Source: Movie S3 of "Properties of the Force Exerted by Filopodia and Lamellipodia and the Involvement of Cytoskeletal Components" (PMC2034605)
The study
The authors culture dorsal root ganglion neurons from 10-12-day-old rats on poly-L-lysine-coated glass for 1-2 days, hold silica beads close to the growth cones with infrared optical tweezers, and use bead displacement to measure forces from filopodia and lamellipodia.

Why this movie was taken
It belongs to the part on single filopodia (thin extensions of the growth cone), with one bead held near an isolated filopodium. No drug treatment is mentioned for it. Single panel, unstained, transmitted light; the exact optics are not stated for this movie. Beads are 1 µm in diameter and amino-coated to reduce sticking. The cross marks the trapped bead's equilibrium position in the trap (red in the printed figure, white here). Trap stiffness 0.006 pN/nm in the caption (0.008 in the figure legend). The clock, top right, is in seconds and runs from 66.20 to 79.95. The stated rate is 20 Hz, but 152 frames over this span average about 0.09 s apart. Scale bar 2 µm. The small ringed particles are not identified.

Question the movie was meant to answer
How does the filopodium move relative to the trapped bead, does it touch it, and does the bead's position change?

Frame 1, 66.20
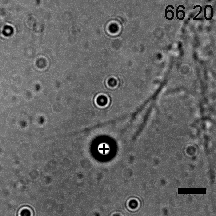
A sensory neuron's growth cone is exploring the glass beside a trapped bead, using filopodia: membrane fingers that, from other work, are stiffened by bundled actin filaments. Filopodia lengthen when actin polymerises at the tip faster than the bundle is drawn back by retrograde flow, and they shorten when that balance reverses. They can also swing sideways, driven by forces at the base, bending or thermal motion. Through these movements the growth cone feels for targets and obstacles.

The trap works as a soft spring. At about 0.006 pN/nm, a 100 nm bead displacement means roughly 0.6 pN, so a push or pull from a filopodium can be read from how far the bead leaves the cross.

At this moment the process leaving the larger cell body of material, probably the growth cone margin, forks into two thin arms. The longer one runs past the bead, with its axis about 1.8 µm from the bead's centre, and fades, either because it thins or because it leaves focus. The shorter, about 3 µm long, ends roughly 1.3 µm from the bead's dark outline. Neither visibly touches the bead, which sits centred on the cross, so no sustained force is evident. Diffraction enlarges the bead's outline, so the true gaps are probably wider. One frame cannot show whether either arm is growing, retracting or swinging.

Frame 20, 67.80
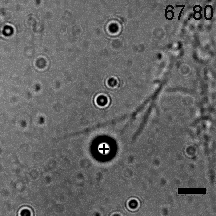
The growth cone's filopodia are flexing, but their attachments stay in place and nothing loads the bead. The far end of the long arm repeatedly comes into view and fades: between 67.4 and 67.5 about 2 µm of its outer shaft drops from view, and it returns within half a second. DRG filopodia grow by actin assembly at about 0.1 µm/s [PMC4713067], so this is far too fast and too reversible to be growth and shrinkage. More likely the thin, poorly anchored distal shaft is bending in and out of focus, driven by thermal motion or small movements at its base. This favours focus over thinning as the reason it faded earlier.

A slender process on the other side of the fork straightens and shows about 0.7 µm more of its length, probably as it settles into focus. The fork and short arm hold their positions, suggesting firmer support near the base. The short arm's tip stays about 1.3 µm from the bead's outline, and the bead remains on the cross, so no sustained push or pull is detectable.

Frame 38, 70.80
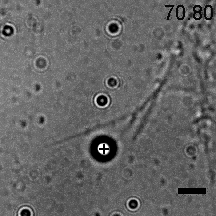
The growth cone is holding its filopodia at nearly constant length, while their slender parts keep flexing and the long arm drifts slightly toward the bead. The short arm's tip has barely moved in 3 s, although net growth at the roughly 0.1 µm/s known from other work would have carried it about 0.3 µm. Actin assembly and retrograde flow are therefore probably near balance there, or both slow.

The long arm's outer end again shortens and lengthens in view, ending slightly farther out than before, which still fits a flexible shaft moving through focus better than growth. Its axis has moved about 0.1 µm nearer the bead's centre, to about 1.7 µm. At the fork, a small spur beside the short arm fades and the two arms look straighter. The spur may have tilted out of focus or folded against the shaft; the frames cannot separate these.

A faint side branch of the long arm, and the long arm's own shaft, pass closer to the bead than the short arm does, within about 0.6–0.8 µm of its outline. Neither visibly touches it, and the bead stays on the cross, so no sustained load is detectable.

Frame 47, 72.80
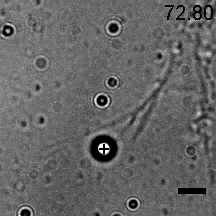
The growth cone's filopodia are still flexing around a stable fork, and none of them loads the bead. The long arm's outer end dims at 71.0, is distinct again at 71.2, weakens by 71.8, partly returns at 72.0–72.4 and is a faint trace by 72.8. A shaft that comes back along nearly the same path within a fraction of a second has probably tilted out of focus rather than been pulled in by retrograde flow. Its axis continues a slow drift toward the bead, now about 1.6 µm from the bead's centre, roughly 0.1 µm nearer than at 70.8. The stem above the fork and the side branch pointing toward the bead look slightly sharper, so parts of the process may be tilting together, perhaps from small movements at the base.

The margin of the larger cell body of material also becomes a straighter, more continuous edge, which could be membrane movement or a change in height.

The short arm's tip stays put, and the side branch still stops well short of the bead's outline. The bead's average position stays within about 10 nm of where it was, so a sustained load above about 0.1 pN is unlikely, although a brief touch could go unseen.

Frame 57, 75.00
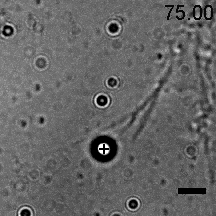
The growth cone's long filopodial arm swings toward the bead, still without loading it. At 73.2 the shaft is distinct along its old line, which crosses a small particle on the glass beside the bead. Between 73.4 and 73.6 it comes off that particle, and by 75.0 its axis has moved from about 1.6 to 1.35 µm from the bead's centre; farther out the shaft has moved nearly 0.5 µm. The stretch between fork and bead moves too, so the arm is pivoting from near the fork. Other work describes DRG filopodia pivoting in this way, possibly because the lamellipodial actin network shears at their base [PMC3749134]. Losing a weak hold on the particle could also have freed it, and the movie cannot separate these.

The small kink on the stem is present until about 73.8, then flattens, and the shaft runs straighter by 75.0. Tension from the base could straighten it while turning the arm; a tilt or roll of the shaft would look similar. The outer end fades within a few tenths of a second after 73.2 as the arm moves, again too fast for disassembly.

The short arm's tip and the side branch have not advanced. The bead's average position stays within about 10 nm of where it was, so even this closer approach brings no detectable sustained push or pull.

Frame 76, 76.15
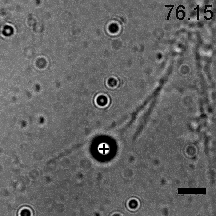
The growth cone's long filopodial arm takes a second step toward the bead. The arm holds its line until 75.7, with only about the first micrometre beyond the bead easily followed; from 75.75 to 75.95 its axis moves from about 1.35 to 1.2 µm from the bead's centre, and the outer shaft comes back into view. By 76.15 it can be followed to about 4 µm from the bead's centre. Micrometres of process regained within about 0.15 s cannot be actin assembly, so an existing shaft has probably moved back into focus as it swung.

Beside the bead, the shaft's projected path now lies about 0.25 µm outside the dark outline. That outline is about 2 µm across for a 1 µm bead, so the true sideways gap may still be about 0.6 µm, with any height difference unknown. After the step the bead sits about 25 nm closer to the shaft's side than before, equivalent to 0.15 pN. A push would have moved it the other way, so contact is not shown.

The stem is slightly irregular again above the fork, where a small dark knot stands out, which weakens the idea of steady tension straightening it. The short arm and side branch hold their positions.

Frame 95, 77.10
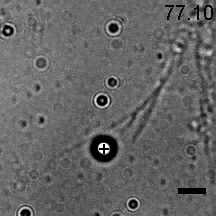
The long filopodial arm swings partly back from the bead and then returns. From 76.25 to 76.70 its shaft lies about 0.1–0.2 µm farther from the bead than at 76.15; at 76.75–76.85 it swings in again within about 0.1 s, bringing its axis to about 1.13 µm from the bead's centre, slightly nearer than before. At about 77.05 it eases out again by less than 0.1 µm. The outer shaft can be followed through most of this, and its far part moves more than the part beside the bead, as expected of a flexible fibre held at its base. Swings that reverse within a second point to bending or pivoting rather than growth.

The dark knot on the stem above the fork begins to creep toward the growth cone, at roughly 0.06 µm/s. That is close to the 0.08 µm/s of lamellipodial actin retrograde flow in DRG neurons [PMC4713067], so flow may be carrying it, although a slow change of tilt could look similar.

The shaft's projected path still passes just outside the bead's outline. The bead stays near the cross, which argues against a sustained sideways load but cannot exclude a brief or very weak touch, or a pass above or below it. The short arm and side branch have not advanced measurably.

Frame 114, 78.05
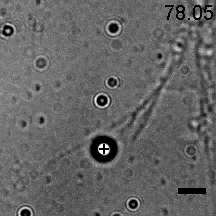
The growth cone's long arm now holds its line close to the bead, with its axis about 1.1–1.15 µm from the bead's centre, wavering by less than 0.1 µm. Its outermost part weakens and returns, as at 77.20 and 77.75, at times reaching nearly 4 µm from the bead's centre. So the arm keeps its length while its far end flexes through focus; changes this quick again favour bending over actin assembly.

The slender process on the opposite side of the fork sharpens gradually into a thin, straight line reaching the larger cell body of material. It does not brighten and fade with the long arm, so the two are probably flexing independently. Particles on the glass keep their appearance, so a stage focus shift is unlikely. The dark knot on the stem continues to creep toward the growth cone at about 0.06 µm/s.

From 77.65 to 78.05 the bead sits about 25 nm to the side away from the shaft, equivalent to 0.15 pN, while particles stuck to the glass do not move with it. Thermal motion in this trap should relax within milliseconds, so an offset lasting 0.4 s is unlikely to be thermal jitter alone. A faint push by the shaft is possible, but the shaft makes no matching move and slow trap drift is not excluded, so contact remains unproven. The short arm and side branch show no net advance.

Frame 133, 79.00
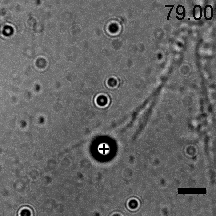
The growth cone's long arm keeps flexing beside the bead, independently of the slender process on the other side of the fork. The arm's outer shaft shortens in view near 78.15, is long again at 78.30–78.45, fades to its nearer part from 78.50 to 78.85, and can be followed far out again by 78.95–79.00, once more too quickly for actin disassembly and regrowth. The slender process stays equally distinct throughout, so one tilt at the shared base is unlikely to be moving both.

Just beyond the bead, the shaft lies perhaps 0.1–0.2 µm farther from the bead's side at 79.00 than at 78.05. The dark knot on the stem has crept a little farther toward the growth cone, at the same slow rate.

The bead has crossed to the shaft's side of the cross: from 78.25 to 78.60 it averages about 20–25 nm that way, with a maximum near 45 nm at 78.40, equivalent to 0.3 pN, and it is back near the cross by 78.65. The direction is opposite to a push. A weak pull is possible, but the bead's wandering does not follow the shaft's sideways movement closely, so no link is shown. The short arm and side branch have not advanced.

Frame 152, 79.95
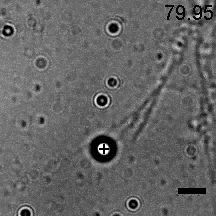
The growth cone's long arm ends the movie swinging closer to the bead than at any earlier moment. Its outer shaft is distinct at 79.10–79.15, faint by 79.50 and visible along nearly the same path at 79.65. Then, within about 0.3 s, the shaft just beyond the bead moves roughly 0.25 µm toward the bead's side, and the stretch before the bead moves the same way. By 79.95 its axis passes about 0.9 µm from the bead's centre, against 1.1 µm at 79.60, so its projected path reaches the bead's dark outline. The far end fades as it moves, probably because the arm also changes height. The place where the side branch leaves the arm changes shape at the same time, so the movement starts near the fork and looks like a pivot rather than growth.

The bead averages about 15 nm toward the shaft's side from 79.20 to 79.80, then sits about 20 nm to the far side in the last three frames, as the arm swings in. A first touch would push it that way, but earlier excursions were as large without such a swing, and three frames are too few to show contact. The outline is twice the bead's true width, so a gap of about 0.4 µm may remain.

The slender process opposite stays distinct throughout, and the short arm's tip has not measurably advanced. The movie stops before the outcome of this approach can be seen.

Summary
Sensory growth cones probe their surroundings with filopodia, membrane fingers that other work shows are stiffened by actin bundles. Tip assembly and retrograde flow set their length, while bending and base movements swing them sideways. Here the forked filopodium explored by flexing and by swinging its long arm toward the bead in steps. The arm's axis lay about 1.8 µm from the bead's centre at 66.20 and drifted to 1.6 µm by 73.4. It swung to 1.35 µm by 75.0 and to 1.2 µm at 75.75–75.95, backed off slightly from 76.25 to 76.70, and then held near 1.1–1.2 µm. In the last 0.3 s it swung again, to about 0.9 µm. Throughout, its outer end appeared and faded within tenths of a second, too fast for the 0.1 µm/s growth of DRG filopodia [PMC4713067]. The fork held its place and the short arm's tip moved no more than about 0.1 µm in nearly 14 s, so net growth there was very small. A knot on the stem crept toward the growth cone at about 0.06 µm/s, as retrograde flow might carry it.

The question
The filopodium moved mainly sideways, toward the bead, by pivoting from near the fork. In other work on DRG filopodia such pivoting pushes beads aside [PMC3749134]. Here its projected path came closest in the final frame, where it reached the bead's dark outline. That outline is about twice the bead's true width and height is unknown, so touch is neither shown nor excluded. The bead showed no lasting displacement: interval averages stayed within about 12 nm of the cross position, or about 0.1 pN. It did wander slowly across the shaft's direction, about 25 nm away from the shaft at 77.65–78.10 and about 20–25 nm toward it at 78.25–78.60, with a maximum near 45 nm (0.3 pN). The movie therefore answers the question clearly for sideways movement and for the absence of sustained pushing, pulling or dragging, but not for brief or sub-piconewton contact.

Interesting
1. The first clear swing began as the long arm came off a small fixed particle beside the bead, between 73.4 and 73.6. Losing a weak attachment may have freed the shaft; chance overlap followed by movement at the base is equally possible. Confidence is low. Adhesion-sensitive imaging (TIRF or interference reflection) or varied coating would test it.

2. After 75.3, once the arm lay close, the bead's offsets across the shaft persisted for about half a second, though thermal motion in this trap should relax within milliseconds. Particles stuck to the glass did not share them. Weak coupling to the shaft, fluid movement or slow trap drift could explain this, and the bead did not follow the shaft's sideways movement closely. Confidence is low. A fast three-axis bead trace, compared with the same trap far from any filopodium, would separate these.

3. The slender process opposite the short arm is curved at 66.20, straighter and reaching toward the larger cell body of material by 70.80, faint near the fork around 75.8, then a thin straight line from about 77.5 to the end. It could be a tether between them that tightens, or a free filopodium. Confidence is low. Membrane labelling with fast three-dimensional imaging would show any connection; laser cutting with recoil would test tension.

